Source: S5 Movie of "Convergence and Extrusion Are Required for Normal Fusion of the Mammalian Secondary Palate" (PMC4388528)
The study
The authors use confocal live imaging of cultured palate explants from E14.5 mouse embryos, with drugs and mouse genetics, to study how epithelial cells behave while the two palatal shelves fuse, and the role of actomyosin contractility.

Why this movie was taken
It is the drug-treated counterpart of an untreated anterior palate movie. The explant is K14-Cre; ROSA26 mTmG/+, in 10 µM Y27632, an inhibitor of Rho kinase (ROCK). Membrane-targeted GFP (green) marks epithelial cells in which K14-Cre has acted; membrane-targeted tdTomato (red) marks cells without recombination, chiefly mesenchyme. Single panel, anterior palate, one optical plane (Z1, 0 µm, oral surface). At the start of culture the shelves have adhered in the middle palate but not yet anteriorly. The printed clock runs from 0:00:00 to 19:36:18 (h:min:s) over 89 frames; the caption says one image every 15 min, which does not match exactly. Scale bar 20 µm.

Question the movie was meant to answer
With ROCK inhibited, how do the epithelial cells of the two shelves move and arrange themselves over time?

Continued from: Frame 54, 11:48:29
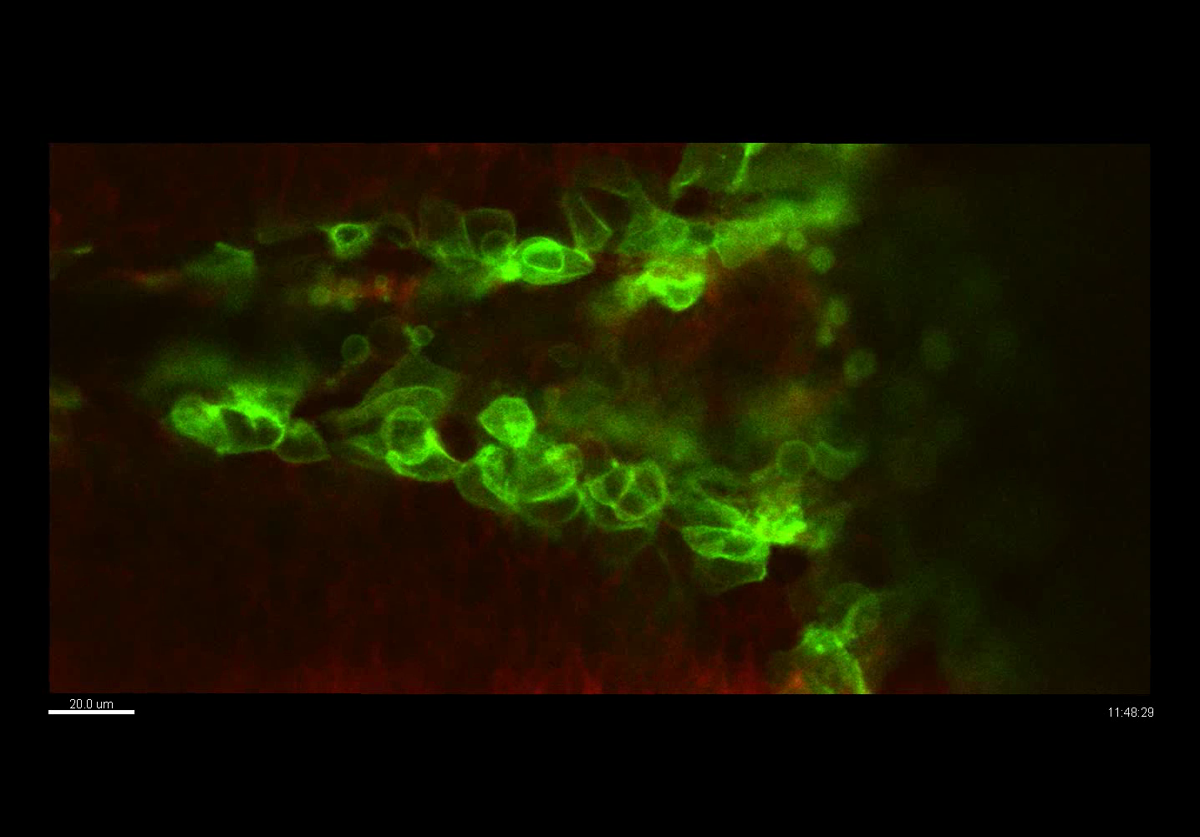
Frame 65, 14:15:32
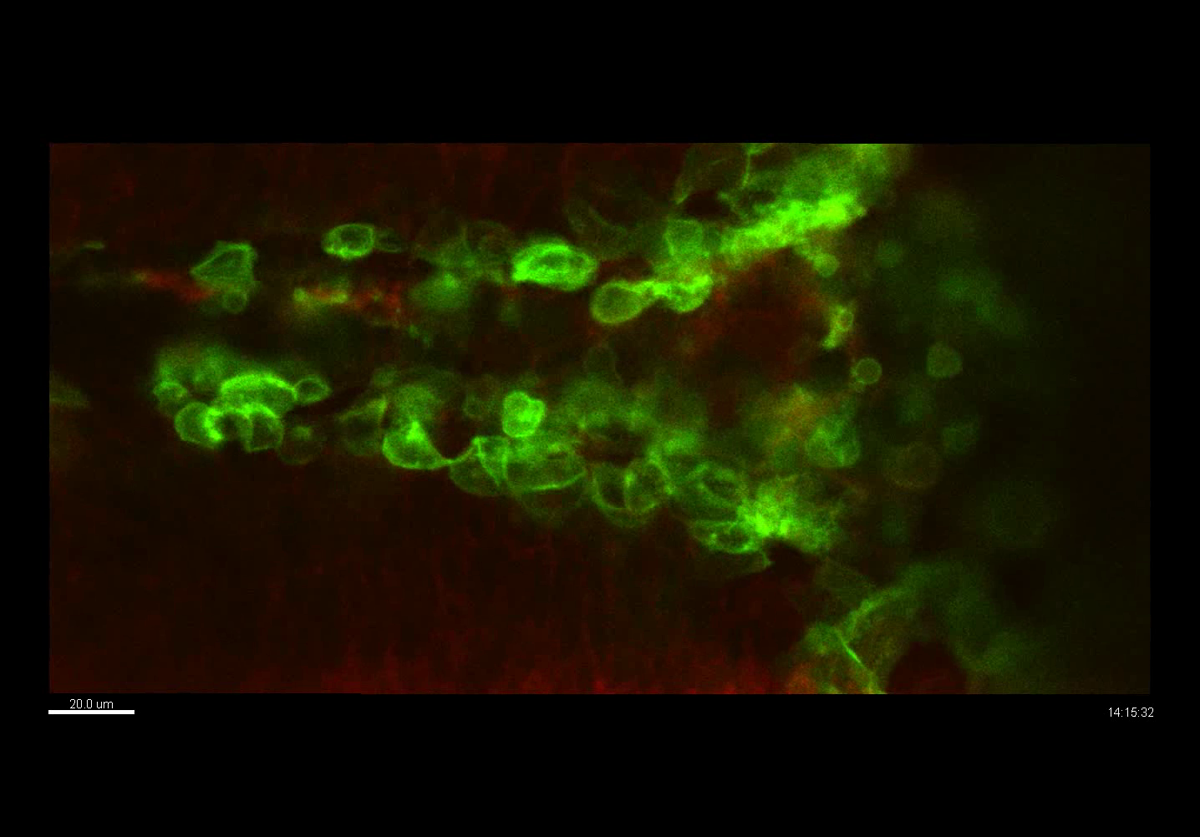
In Y27632 the trailing epithelium now piles up and separates locally, while the shelves themselves hardly approach: their tracked edges close by less than 1 µm. Near the narrow end, a group with a few broad outlines becomes a tiered cluster of small rounded cells. The nearest sharply outlined cells of the two shelves are now about 20 µm apart instead of nearly 30, so this comes from cells entering the plane or moving over their shelf, not from shelf advance.

The superficial cell I described as broadening its contact instead pulls into a teardrop, then shrinks from roughly 12 to 10 µm, turns lumpy and sits off the deeper row; extrusion is again plausible, though not shown. The rosette stays about 17 µm wide, but its gap-side wall blurs beside a widening GFP-free space, by opening or leaving the plane. The fan-tipped club cell fades gradually and its beads dwindle to specks, by retraction or leaving the plane.

Opposite, a blurred lobe gradually sharpens into a rounded cell tethered by a narrow neck, probably rising into the plane. The ring inside the spindle-shaped cell flattens and fades, which favours overlap or a collapsing vacuole over engulfment. In the open wedge, faint rounded GFP-positive bodies begin to show.

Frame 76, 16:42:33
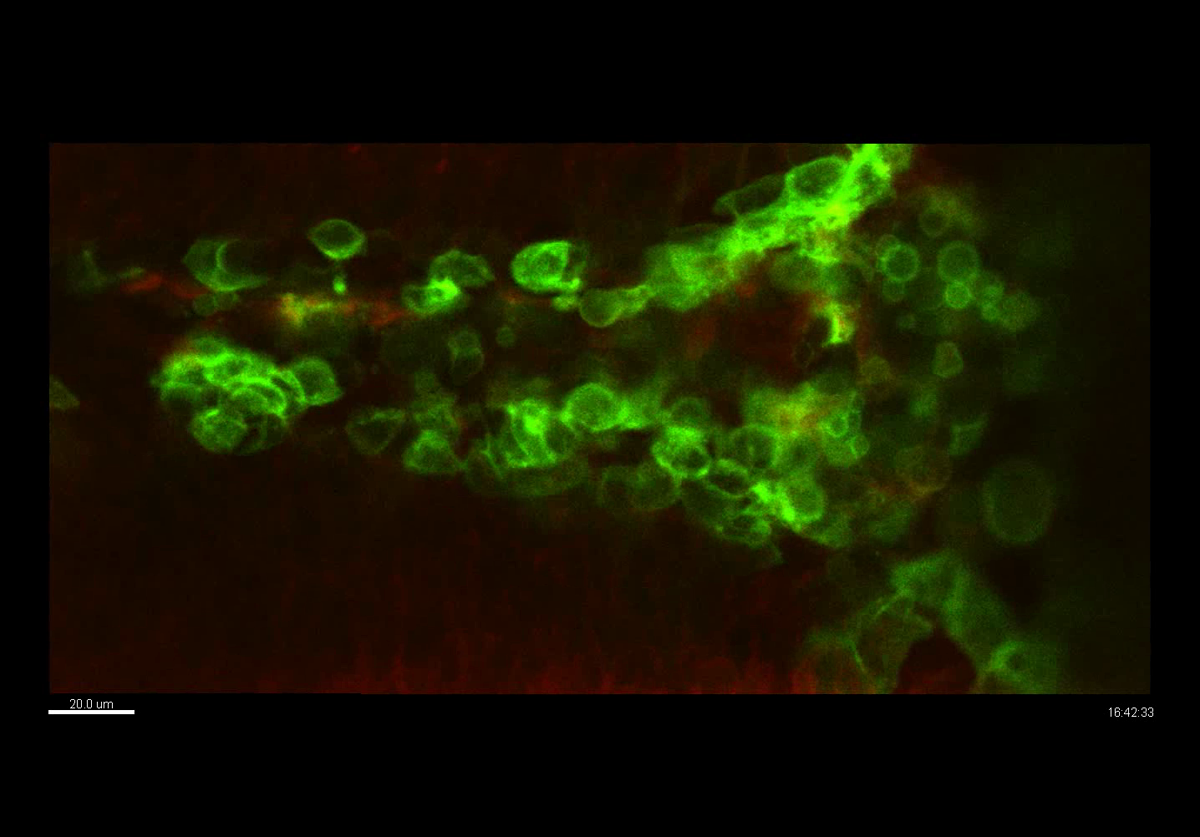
In Y27632 rounded superficial cells now dominate the plane. In the open wedge between the shelves, blurred patches sharpen into separate GFP-positive rings and spheres about 5–16 µm across, and GFP-positive area there grows about fourfold. They could be loosened periderm, shed cells or fragments; because they sharpen where blurs already lay, tissue shifting through the plane must reveal at least some.

The trailing epithelium becomes a multilayered heap. At the narrow end, small outlines crowd into a compact cluster, bringing the nearest sharply outlined cells of the two shelves to roughly 10 µm. The cluster's deep border barely moves, and blurred gap-side cells sharpen as the rosette dims, so much of this apparent narrowing is tissue shifting through the plane, not shelf advance. The lumpy superficial cell I thought might extrude instead becomes angular and abuts the row again, weakening that reading. Beside it, a diffuse patch resolves into a round cell about 12 µm across.

On the opposite shelf, the necked cell stretches into a teardrop, then its head rounds again, still attached. The bright oval cell gains a dim side compartment, with small GFP-positive bodies beside it, possibly blebs or fragments. A faint cell profile enters the gap without bridging it. Loss of ROCK-dependent tension could favour such persistent clumping, but the untreated explant is needed to judge.

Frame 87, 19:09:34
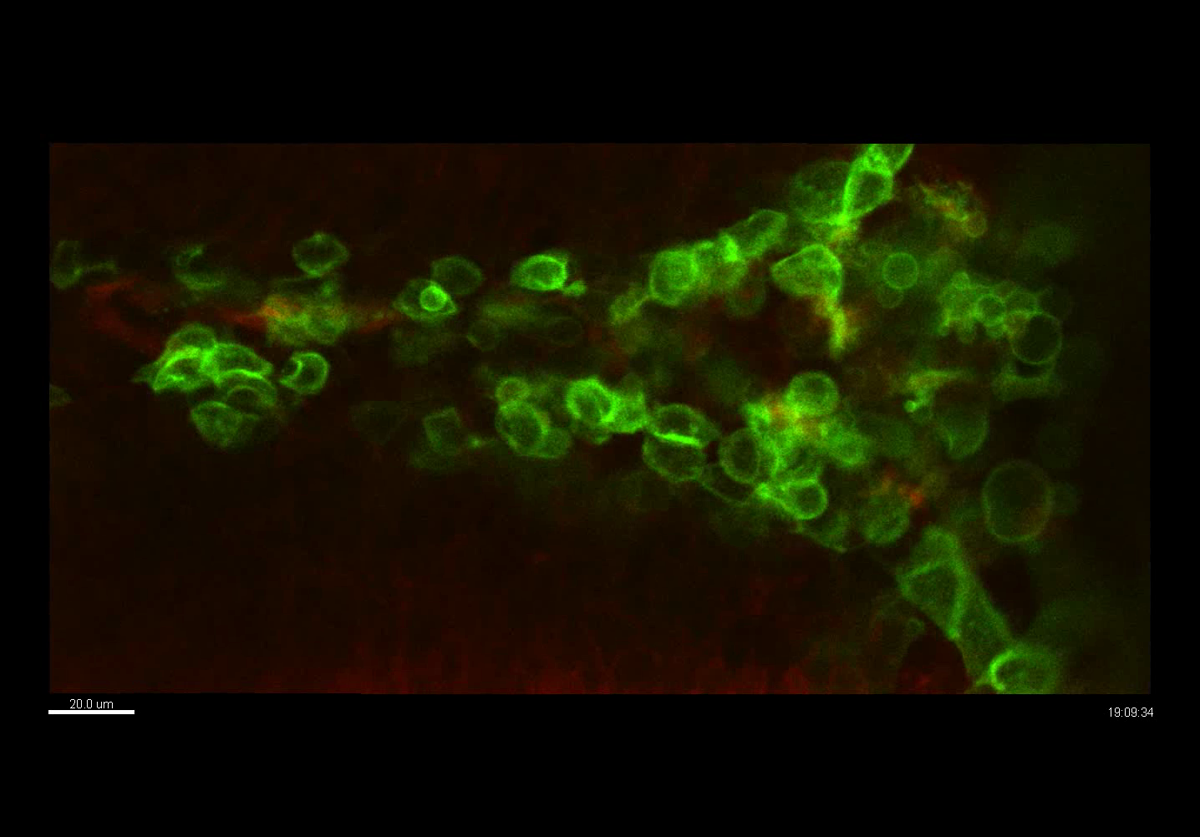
The epithelia still form no continuous seam in Y27632 after about 19 h, but neighbours within a shelf can build broad contacts. In the trailing shelf, a blurred cell sharpens against a brighter one, and their boundary becomes a bright, flat interface about 10 µm long that forms over roughly an hour, then persists. Adhesion spreading is more likely than division, since both cells were visible beforehand. Next to them, a cell stretches into a thin outline linking them to the next cluster.

At the narrow end, a blurred GFP-positive patch and a tdTomato strip from the opposite shelf nearly abut the trailing cluster, but tissue moving through the plane could explain this and no shared junction resolves. That cluster loosens and one cell turns crescent-shaped, so my suggestion of persistent clumping was too strong.

Opposite, the continuous row resolves into rounded cells, the bright oval shrinks from about 16 to 12 µm, and a small ring appears inside a cell, probably overlap or a vacuole. Many outlines sharpen together, so focus drift contributes.

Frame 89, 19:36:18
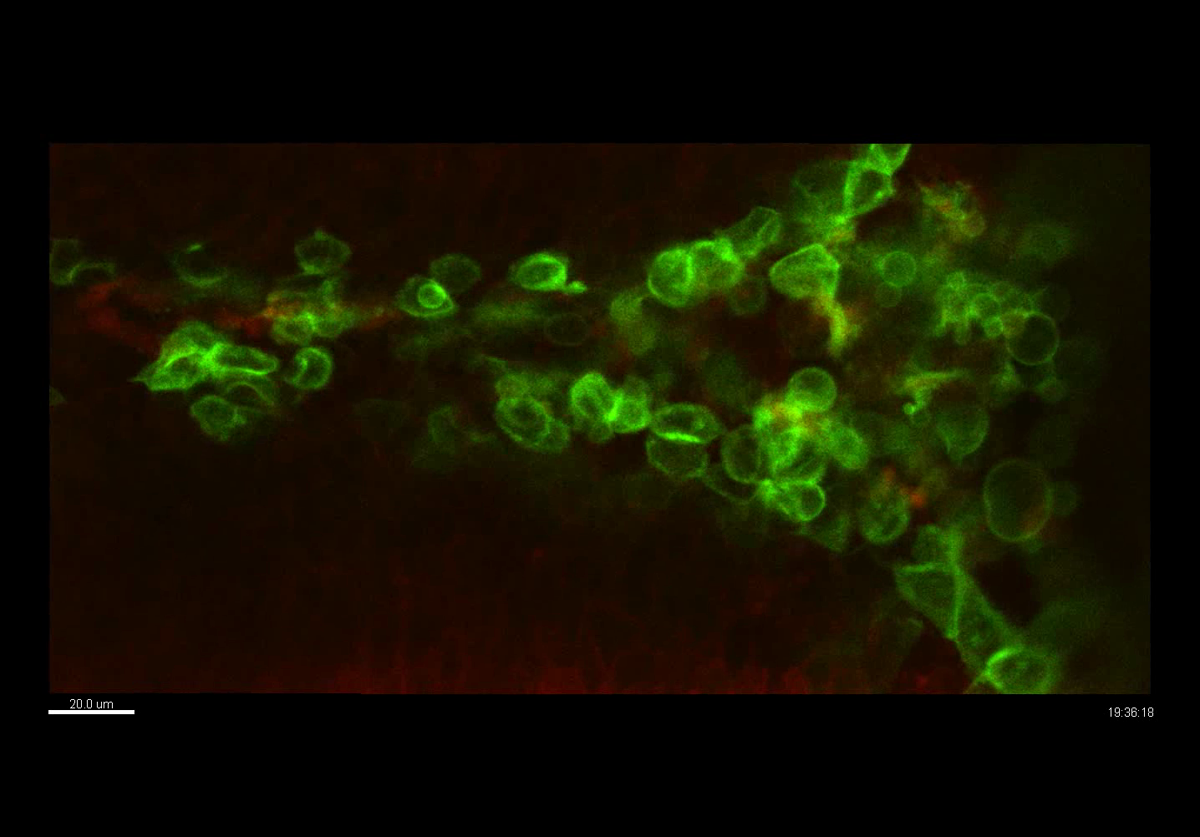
In the last half hour in Y27632, neighbours within each shelf keep tightening contacts, but no junction spans the shelves. The flat interface on the trailing shelf holds its length of about 10 µm, supporting a stable adhesion. Beside it, two cells gain a sharper bright boundary, and on the opposite shelf two blurred, overlapping profiles resolve into rounded cells sharing a clear interface. Doubled membrane GFP at apposed surfaces, perhaps with adhesion spreading, would explain these lines; focus drift may sharpen them. The thin-walled head of the necked cell has already left the plane; the small bulb still hanging on its tether rounds up.

At the narrow end, the blurred GFP patch resolves into small rounded cells only a few micrometres from the trailing cluster, so what I called a patch is cellular. Even here, no shared boundary is visible.

With ROCK inhibited, then, cells still move, reshape and adhere, yet remain loose, rounded clusters rather than an ordered seam in this plane. Whether lost contractility causes this requires the untreated explant.

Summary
In palate fusion, medial edge epithelia meet, merge into a shared seam and are later removed. ROCK-driven actomyosin tension could power those steps. In Y27632, the shelves start about 50 µm apart at the narrow end (0:00) and close by about 22 µm in the first 6 h. From 6:14 to 16:42 their tracked edges close by less than 1 µm and mainly drift together.

The epithelial cells stay active. They reshape and remodel contacts (3:07–6:14), round up and separate (9:21), form a rosette (11:48), then appear piled up (14:15–16:42). From about 9 h, and steeply after 14:15, the open wedge fills with rounded GFP-positive bodies. Late neighbours build broad interfaces within a shelf, including a lasting one about 10 µm long (17:49–19:36). Several rounded cells appear to re-spread or reattach, so rounding is not always terminal.

By 19:36 GFP-positive cells of the two shelves lie only a few micrometres apart at the narrow end, but no resolved junction joins them. Most of the later narrowing comes from tissue shifting through the plane.

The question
The movie answers it partly. With ROCK inhibited, cells still move, round up and adhere, but mostly travel with their shelf and rearrange locally. No shared seam or coordinated intercalation between shelves is visible.

In the untreated mTmG anterior movie (S1, 10 µm deep), the rows meet by about 5 h and narrow into a compact shared seam by about 8–12 h. That contrast fits a need for ROCK-dependent tension, as does the dispersal of seam cells when myosin II is lost genetically (PMC9188751). Three cautions remain. S1 is deeper and its epithelium is more fully labelled. Rounded, heaped cells also occupy its wedge before it converges, so heaping alone is not a drug effect. At the oral surface, the gap fills with cells within 1–2 h both untreated (S6) and in blebbistatin (S8), so low contractility need not prevent contact; the missing contact here may reflect this explant.

One plane cannot exclude a deeper seam or separate many cell movements from focus drift. tdTomato fades here and in S1, so its loss is not mesenchymal loss. Myosin activity was not measured, and Y27632 can inhibit other kinases (PMC10508688).

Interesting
1. Large rounded GFP-positive bodies persist for hours, then some flatten or give way to angular profiles (about 7:07–11:48). They may be loosened periderm or living cells that re-adhere. Moderately sure of the persistence, unsure of identity. Test with a periderm marker such as keratin 17, a death dye and z-stacks.

2. A tdTomato-positive strip lies between the GFP rows near the narrow end (14:15, 19:36). It could be unrecombined periderm or epithelium, or mesenchyme exposed through a breach. Sure it is present, unsure of its source. Stain the fixed explant for E-cadherin, vimentin and laminin.

3. Rounded cells and rings gather in the open wedge by 19:36, where no sharp signal was present at 0:00. They may be superficial cells accumulating ahead of contact, or shed without clearance; round bodies also lie between the shelves in the untreated and blebbistatin movies. Confident they appear in the plane, unsure how many are new, because blurs sharpen. Track sparsely labelled cells in 3D with and without Y27632, including washout, alongside caspase and viability reporters.

